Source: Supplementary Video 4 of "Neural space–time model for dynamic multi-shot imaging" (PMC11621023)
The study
The authors develop a computational method (NSTM) that estimates a scene and its motion together from images captured one after another, and test it on three imaging systems, including three-dimensional structured illumination microscopy (3D SIM).

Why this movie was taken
It is a live-cell test of the method. A live human RPE-1 cell expresses StayGold-tagged endoplasmic reticulum (ER), shown in grey. Left: raw images. Middle: NSTM reconstruction, with coloured arrows for the estimated motion; colour gives direction (see colour wheel). Right: conventional 3D SIM reconstruction. Each acquisition uses three illumination orientations ("rot") with five phase shifts each, over 12 planes 150 nm apart. The label gives time, acquisition, rot and phase; the clock runs from 0.375 s to 25.395 s over five acquisitions, 75 frames in all. Frames are probably not evenly spaced, as changing orientation takes longer than changing phase. Scale bar 1 µm.

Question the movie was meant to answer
How does the ER look and move within and between acquisitions, and how do the two reconstructions of it compare over time?

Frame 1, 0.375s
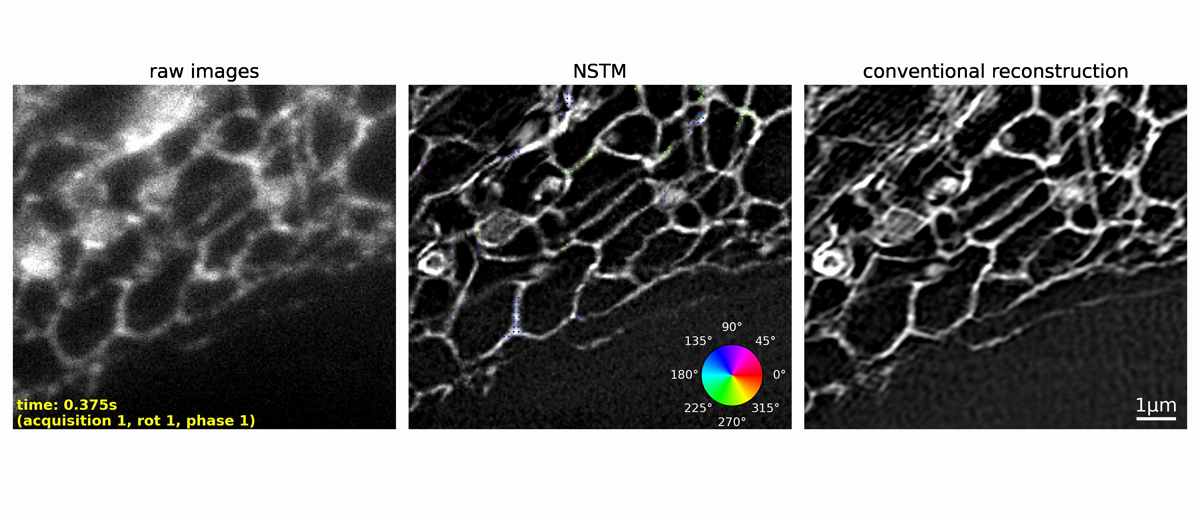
The endoplasmic reticulum (ER) here is one continuous membrane system, and StayGold marks it in the thin periphery of an RPE-1 cell. From other work, reticulons and REEPs curve the membrane into tubules [PMC7835363], and atlastin fuses tubules and helps maintain the network [PMC5021524]. Kinesin and dynein rearrange tubules along microtubules, while thermal and cytoskeletal forces make them sway. Junctions can therefore slide and loops open or close within seconds. The test is whether such movement can be followed within one acquisition of 15 pattern exposures; conventional reconstruction assumes the ER holds still throughout, so moving tubules may blur or double.

At the start, the network is intact and well connected. Tubules enclose polygons of cytoplasm up to the cell margin, and several long tubules run side by side, probably along shared microtubule tracks. Deeper in the cell, the raw signal is brighter and hazier, consistent with thicker cytoplasm and more stacked ER. A rounded patch there may be a sheet or a dense tubule cluster; a separate compact body lies about 1.8 µm beyond it, a smaller patch sits beside a junction near the margin, and a bright ring may be ER wrapped around an organelle. A slender tubule runs for about 1.9 µm under the rounded patch, linking the tubule beside the ring to the parallel tubules. NSTM draws almost no motion yet, which says little about stillness, because no earlier exposure exists for comparison. Both reconstructions resolve much the same network.

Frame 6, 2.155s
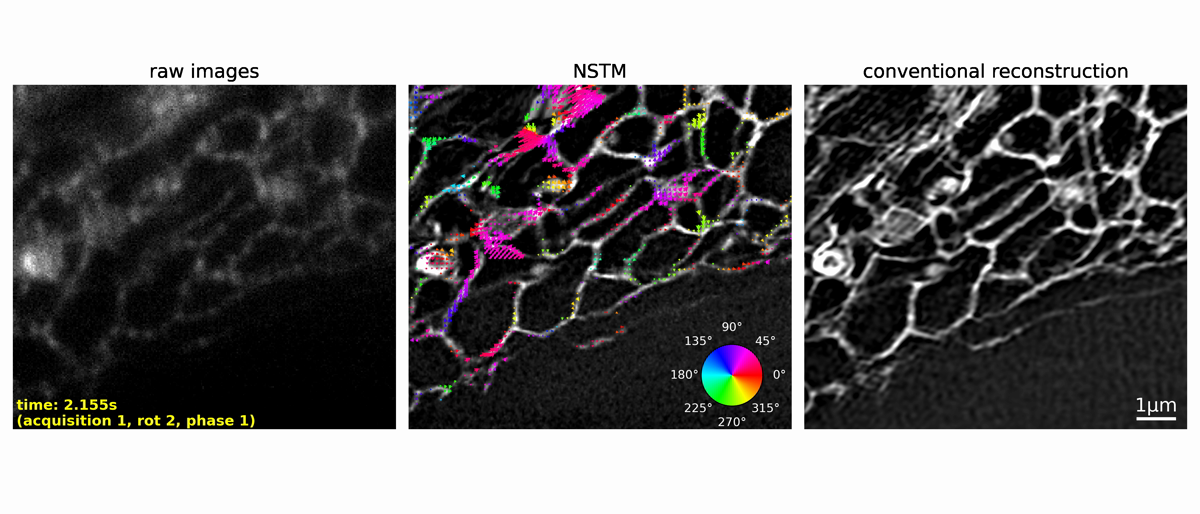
The ER loses a connection here while the rest of the network shifts unevenly. The slender tubule that ran under the rounded patch is visible through the first orientation but no longer spans its polygon 1.7 s later. It may have broken and retracted, been swept up against the patch, or left the focal plane; the label cannot separate these. During the first orientation itself, tubules and junctions barely move over 0.1 s.

Across the gap, the raw images show the tubule beside the ring shifting up by about 0.2 µm, the second patch moving up and right by about 0.2 µm, and the deeper patch only just starting, by about 0.1 µm. NSTM agrees, assigning motion to most of the network, largely obliquely toward the upper right; tubules near the margin move less and in mixed directions. Motors or moving organelles could drag the deeper ER, though neither is labelled.

More arrows need not mean faster motion, since the time gap is much longer. The dimmer raw signal probably reflects illumination, not ER loss. Conventional SIM is unchanged from the first orientation and still draws the slender tubule that the raw exposures no longer show, so it combines exposures in which the network differed.

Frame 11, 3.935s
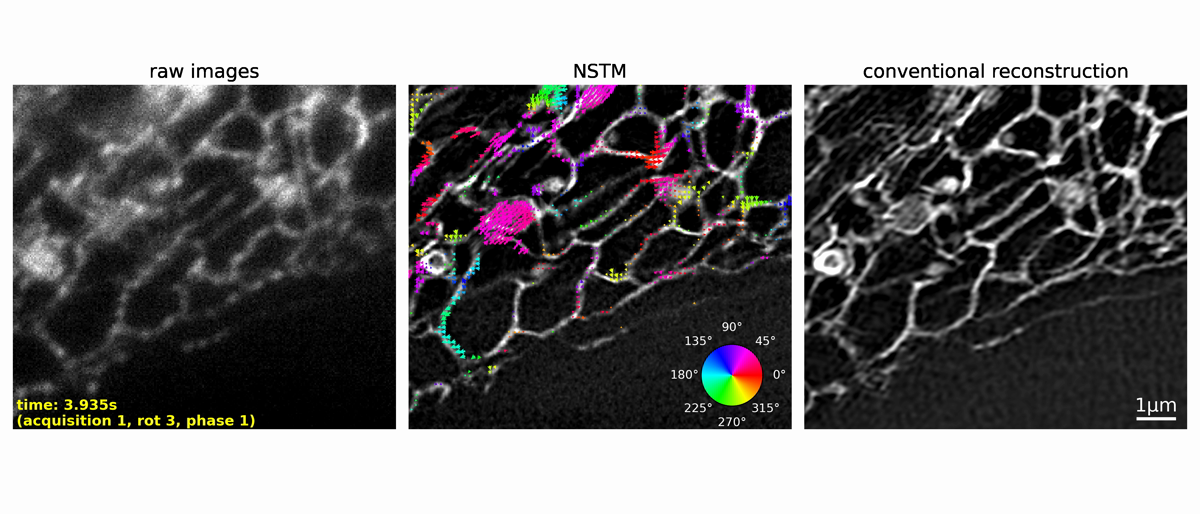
The deeper ER is now clearly on the move: the sheet-like patch travels about 0.3–0.4 µm toward the upper right across the roughly 1.7 s before the third orientation, while the compact body ahead of it stays put. This looks like a pull on the patch itself, not a drift carrying the whole network. Nothing shifts noticeably during the 0.1 s of the second orientation.

The long tubule beside the ring turns from moving up to moving left, by about 0.1 µm. Such turning suggests lateral swaying under changing tension rather than steady transport, though the cytoskeleton is unlabelled. Several margin and parallel tubules now move little. At about 0.2 µm per second the patch is slow for a freely running motor, so drag from its attached tubules or a slowly moving organelle is likely.

The raw signal's return to brightness supports an illumination cause for the earlier dimming. Conventional SIM now redraws the patch visibly further along and drops the slender tubule beneath it. It therefore follows large movements, in steps and late, probably as newer exposures replace older ones.

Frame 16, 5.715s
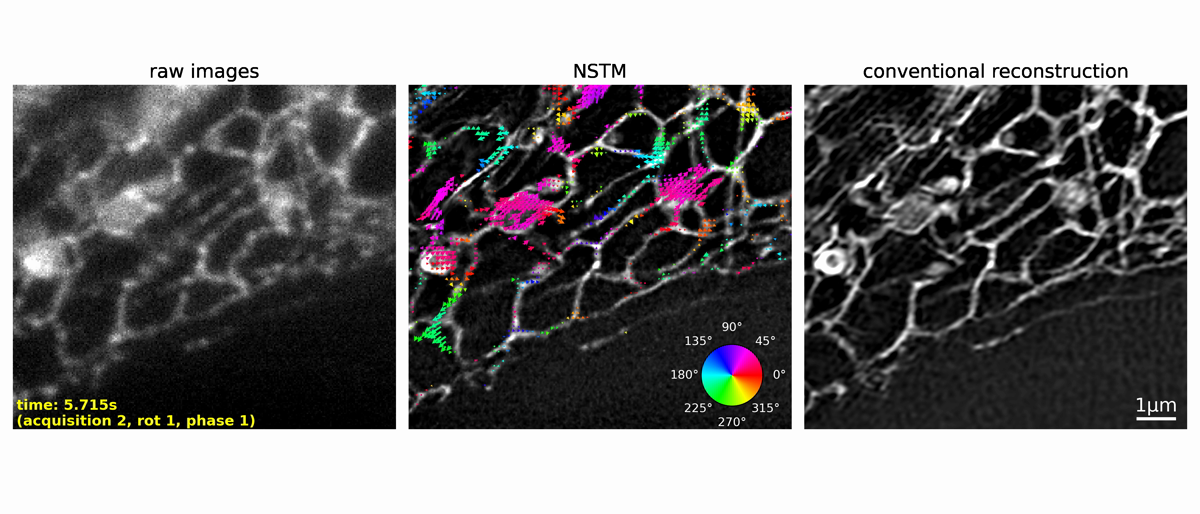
The ER is being pulled differently from place to place. As before, almost nothing moves during the 0.1 s third orientation, and displacement appears across the following gap of about 1.7 s. In the raw images the deeper sheet-like patch continues toward the upper right by about 0.2 µm, while the second patch shifts the opposite way, down and slightly left, by about 0.3 µm. The two patches are therefore not sharing one pull or one drift of the whole cell.

The tubule beside the ring moves back up and right by about 0.1 µm, reversing its last leftward shift, which fits swaying. Tubules above the deeper patch shift up and right by about 0.3 µm. The presumed organelle ring stays within about 0.1 µm of its place.

NSTM's arrows do not describe this gap. They send the second patch up and right and the tubule beside the ring down and left, against the displacement seen since the last exposure. A new acquisition begins here, so they probably describe motion fitted within it.

Conventional SIM advances the deeper patch slightly and misses the second patch's shift.

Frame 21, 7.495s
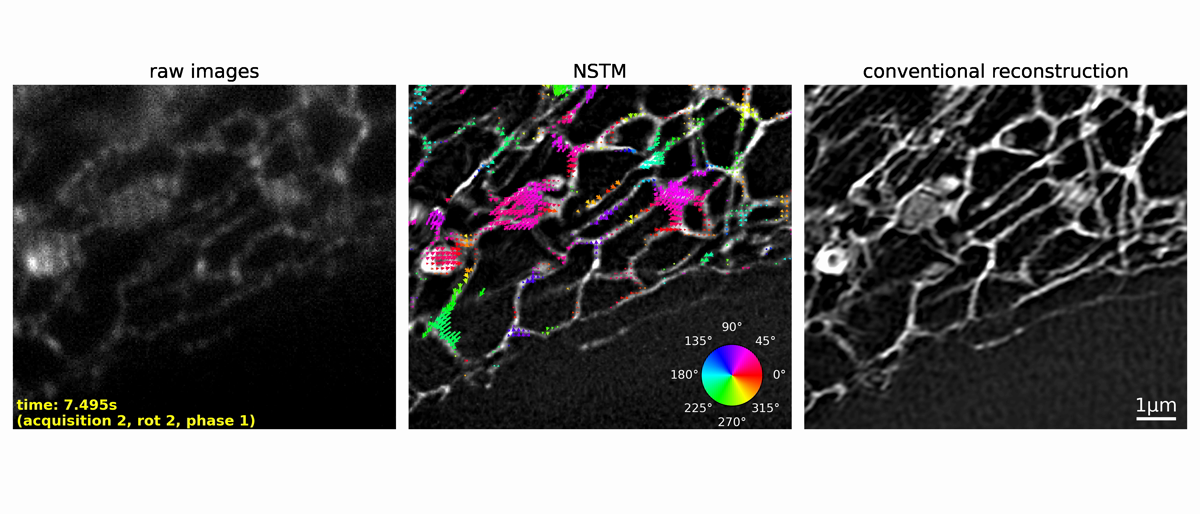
The ER keeps most of its polygons while different regions continue to move independently, as expected from local pulling. Tubules again shift little during the 0.1 s first orientation; displacement appears across the next gap of about 1.7 s. The deeper sheet-like patch advances roughly 0.2 µm more toward the upper right. The second patch moves up and right by about 0.3 µm, undoing its last shift, so it swings back and forth while the deeper patch keeps one heading.

The tubule below the ring moves down and left by about 0.1 µm, and the upper junction moves left by about 0.2 µm. Some neighbouring parallel tubules appear to move sideways in opposite directions, probably under separate local forces. A bright compact body begins to show at the deep edge of the view, above the ring.

NSTM's arrows now match these raw displacements and are almost the same as at 5.715 s. Both sets therefore report this one interval, and their similarity is not evidence that a pull lasted through two.

The raw signal dims again at the second orientation, supporting an illumination cause. Conventional SIM moves the deeper patch forward but breaks up the tubule below the ring, as if mixing exposures from different moments.

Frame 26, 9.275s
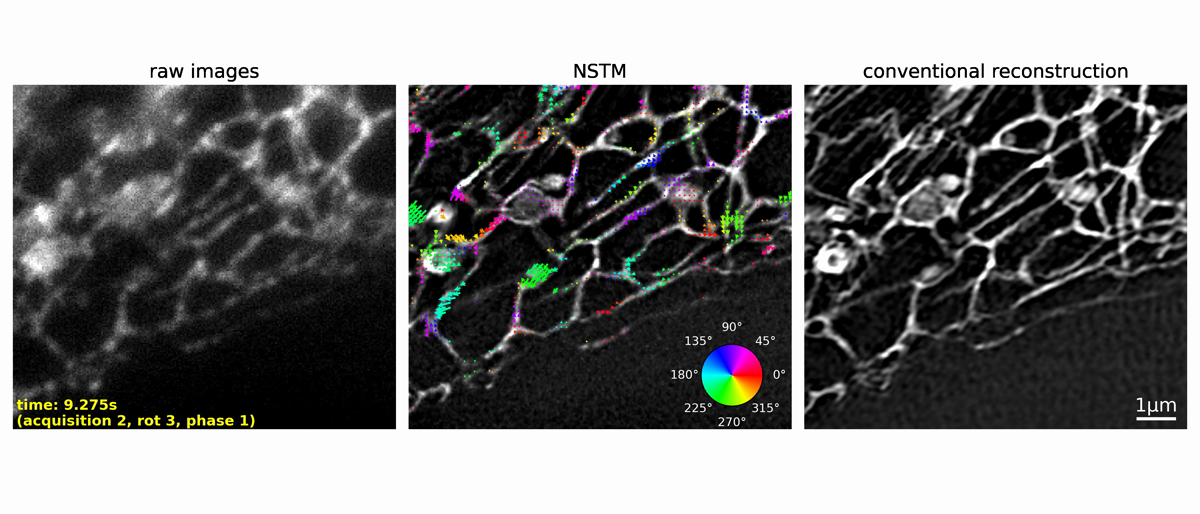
The deeper pull has stalled. After about 7 s of heading toward the upper right and nearly 1 µm of travel, the sheet-like patch gains at most 0.15 µm and its trailing edge stops; it now lies against the compact body, which has stayed in place. The second patch also quiets. A motor-driven run that stalls, a moving organelle that stops, or contact with the compact body could explain this.

Motion instead appears elsewhere. A bright compact body moves into view from deeper in the cell and settles next to the presumed organelle ring, at least 0.6 µm within this gap, as expected of a transported organelle or a dense knot of ER. The tubule below the ring shifts left by about 0.4 µm. The small patch inward of the margin moves down and left by about 0.3 µm, onto the inner end of the tubule that runs to the margin. The ring itself moves by no more than 0.1 µm, so it does not follow its neighbours.

The deeper patch now shows a rounded rim and dimmer interior in both reconstructions, so it may be ER wrapped around an organelle rather than a plain sheet. Conventional SIM sharpens that rim and moves the small patch only about half as far.

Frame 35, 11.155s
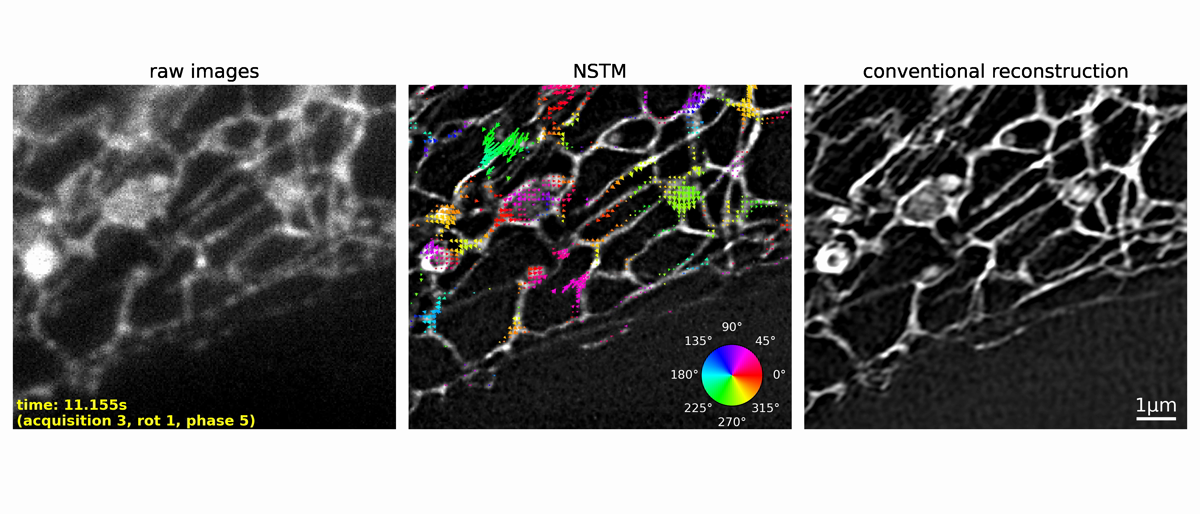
The ER is comparatively quiet across the roughly 1.7 s gap before the third acquisition, and its polygons and junctions persist. In the raw images the deeper patch moves by less than 0.1 µm, so its stall continues and it rests against the compact body. The second patch drifts right by about 0.1 µm, and the small patch inward of the margin barely shifts.

The clearest movement is in the tubule below the ring, which continues left by about 0.2 µm while the ring stays in place. Movement in one direction over two successive gaps favours a sustained pull on that tubule over swaying. The bright body above the ring creeps on by about 0.1 µm.

NSTM draws strong motion elsewhere, including down-left motion above the deeper patch, downward motion of the second patch and rightward motion of the small patch. Raw images show no such displacement since the last orientation, so at the start of an acquisition these arrows probably describe motion within it rather than the gap just crossed.

Little moves during the 0.1 s first orientation; the changing bright spots on junctions follow the illumination pattern. Conventional SIM also shows almost no shift.

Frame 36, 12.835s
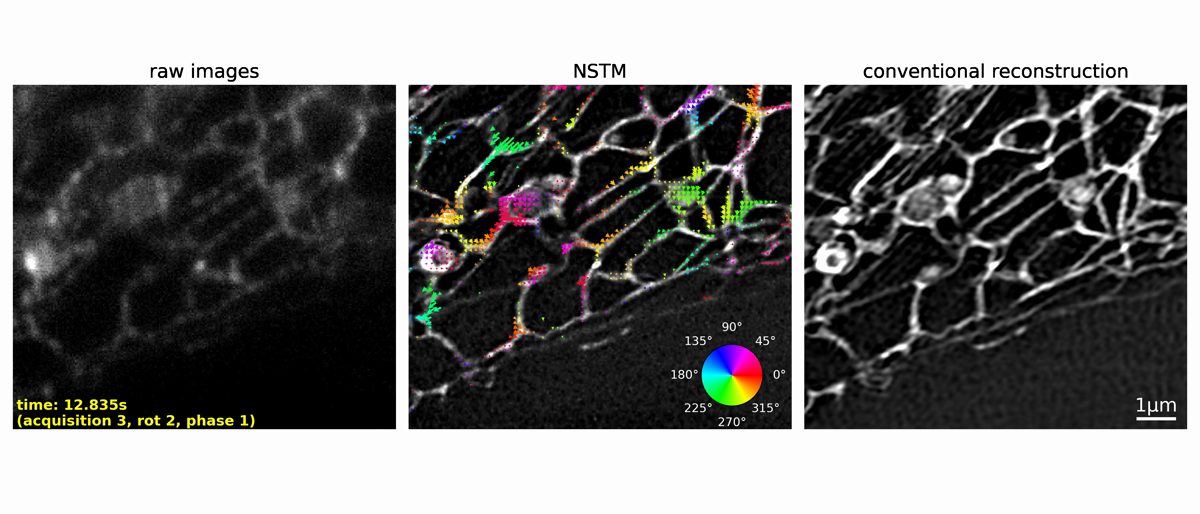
Local pulls now pick up across the 1.7 s gap to the second orientation, while the main polygons and junctions stay joined. The second patch moves down and slightly left by about 0.15 µm, and tubules beside it move down too; a shared local force, or tension passed through their connections, probably links them. Averaged over its five exposures, even the dim raw image shows this shift. Tubules above the deeper patch move down-left by about 0.2 µm, and the small patch inward of the margin moves right by a similar distance along its tubule.

The deeper patch itself stays nearly still. NSTM draws motion toward the right and upper right along its trailing side, where the raw shift is at most about 0.1 µm, so any renewed pull is weak. The tubule below the ring moves left again, for a third gap, while the ring stays in place; they remain poorly coupled.

NSTM's arrows match most of these displacements and nearly repeat those at 11.155 s, so both describe this one interval rather than a motion sustained through two.

Conventional SIM now renders the second patch rounder, but otherwise moves little. No fusion or breakage is visible.

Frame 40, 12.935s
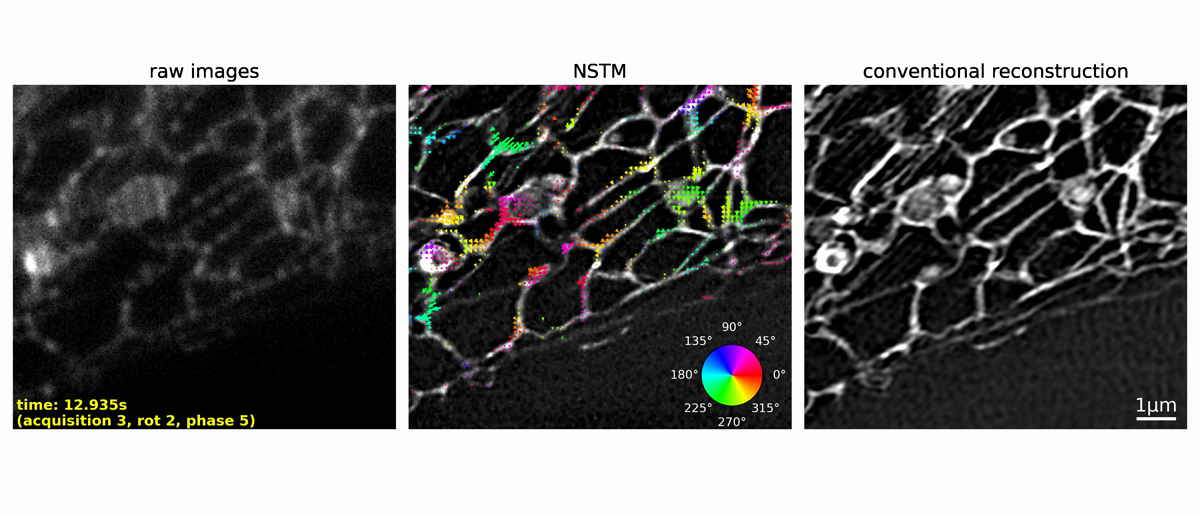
The ER holds its shape over this 0.1 s, with the same polygons, junctions and parallel tubules and no visible fusion or breakage. This fits its slow movement: a patch covering roughly 0.15 µm in 1.7 s would travel only about 10 nm here, well below what 3D SIM can resolve. The stillness therefore doesn't mean the pulling has stopped.

NSTM keeps nearly the same headings, with the second patch and its neighbouring tubules directed downward and the deeper patch toward the right and upper right along its trailing side. Arrows on the deeper patch thin, too little to call a slowdown.

In the raw images, the second patch changes from diffuse to compact and junctions brighten and dim between phases, as the shifting illumination pattern would produce. That flicker makes any one exposure a poor guide to position, but it largely cancels over five phases, and the second patch's lower position remains. Conventional SIM is unchanged.

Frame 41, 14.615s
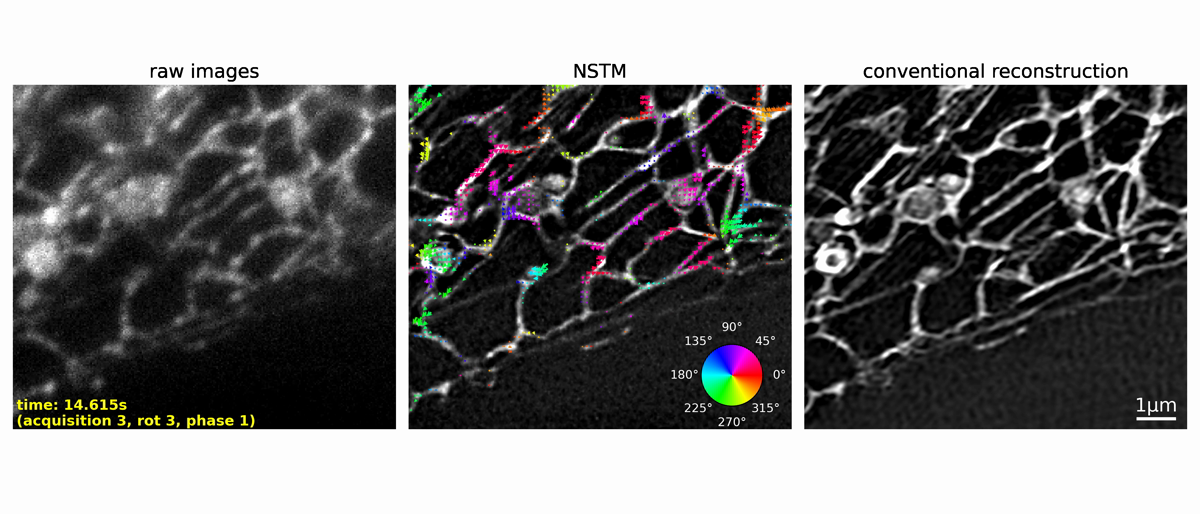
Several local movements reverse across the roughly 1.7 s before the third orientation, and the raw images confirm it. The second patch comes back up and right by about 0.1 µm, the small patch inward of the margin moves left by about 0.25 µm after moving right, and tubules above the deeper patch return up and right by about 0.2 µm. The deeper patch itself moves less than 0.1 µm and the ring stays in place.

Back-and-forth movement of this size fits elastic recoil or fluctuating forces better than sustained transport, though sampling every 1.7 s could miss faster swings. In other cells, most established tubules fluctuate thermally and only some are visibly driven [PMC8355327].

The network is also starting to rearrange at the base of the parallel tubules. The short link between two of them tilts as its inner end slides about 0.3 µm along its tubule toward the second patch, narrowing the polygon beside it. Sliding junctions of this kind remodel polygons without any tubule having to break.

NSTM shows these movements, including the sliding link. The brighter raw image again reflects illumination. Conventional SIM shows almost none of the reversals and leaves a gap in the tilting link.

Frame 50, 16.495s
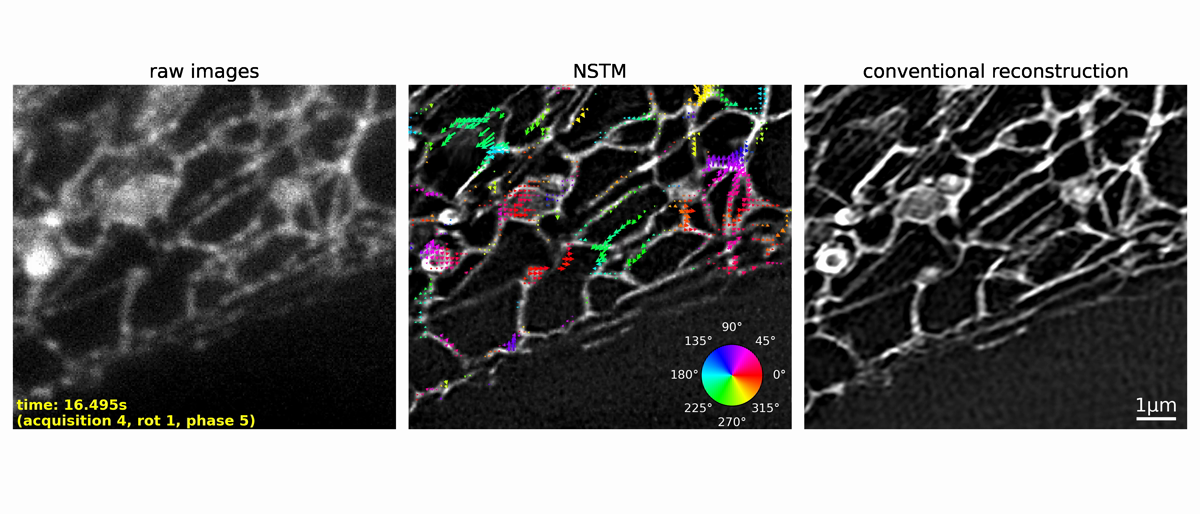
The ER rearranges at the base of the parallel tubules across the roughly 1.7 s gap before acquisition 4. The short link that stood between two of them has slid further along, and the parallel tubules now converge toward it, so the polygon they enclosed narrows to a sliver. Sliding of a junction, perhaps with two tubules drawn side by side, would produce this; whether membranes fused cannot be resolved. Elsewhere the main polygons persist.

Other movement is modest. The second patch drifts up and right by about 0.1 µm, the small patch settles slightly down and left onto its junction, and the deeper patch and the tubules above it hardly move. The presumed organelle ring again stays within about 0.1 µm, although NSTM has sent it up and right at the start of each acquisition since the second; that repeated heading is probably not real motion.

Many of NSTM's arrows reverse here, but a new acquisition has begun and they match the raw displacement of this gap poorly, so I do not read them as reversals across it. The main evidence against rhythmic swaying is that the raw network shows no such alternation. Little moves during the 0.1 s first orientation. Conventional SIM shows almost no shift.

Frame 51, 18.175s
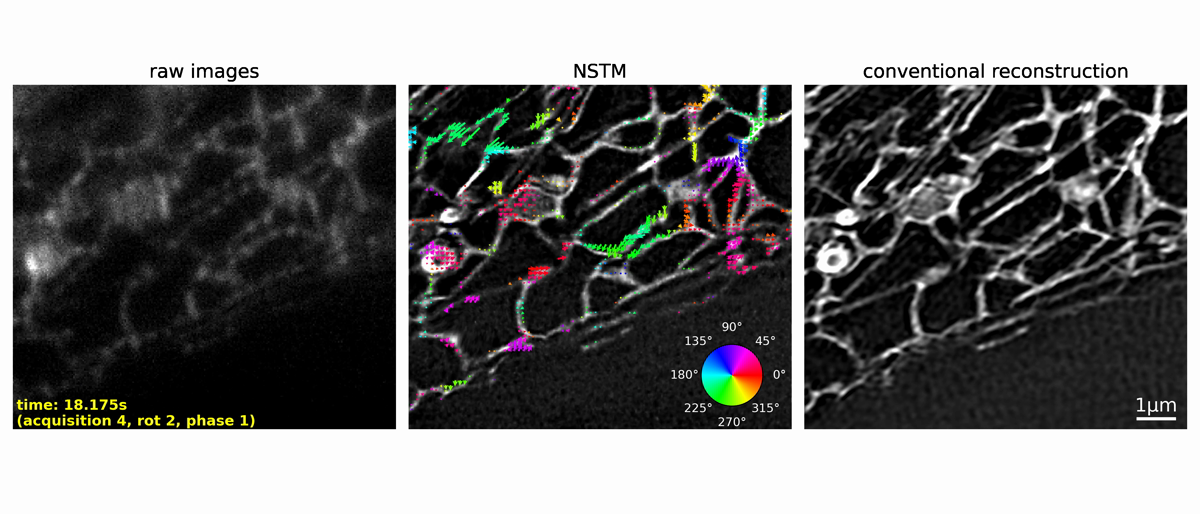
The ER is now visibly bending: the tubule joining the small patch to the margin bows leftward by a little over 0.1 µm at its middle, with both attachments intact. The curve has grown from the milder one it had one orientation earlier rather than appearing at once, and its lower end shifts slightly right under it, while the small patch slides right along its own tubule by roughly 0.3 µm. A tubule this soft needs little force to bend: in another human cell type ER tubules curve spontaneously over 3–5 µm [PMC5705721], so a bow of 0.1 µm in a tubule 1.3 µm long could come from thermal motion, drag at its junctions or crowding from the side.

The bow appears alike in the raw exposures, in NSTM and in conventional SIM, so it is not an estimation error of either method.

Elsewhere, the long tubule between the two patches moves down-left by about 0.2 µm and meets its neighbour nearer the second patch, continuing the rearrangement there. Tubules above the deeper patch move left. The deeper patch shifts by less than 0.1 µm. NSTM's arrows match this gap and nearly repeat those at 16.495 s, so both describe one interval.

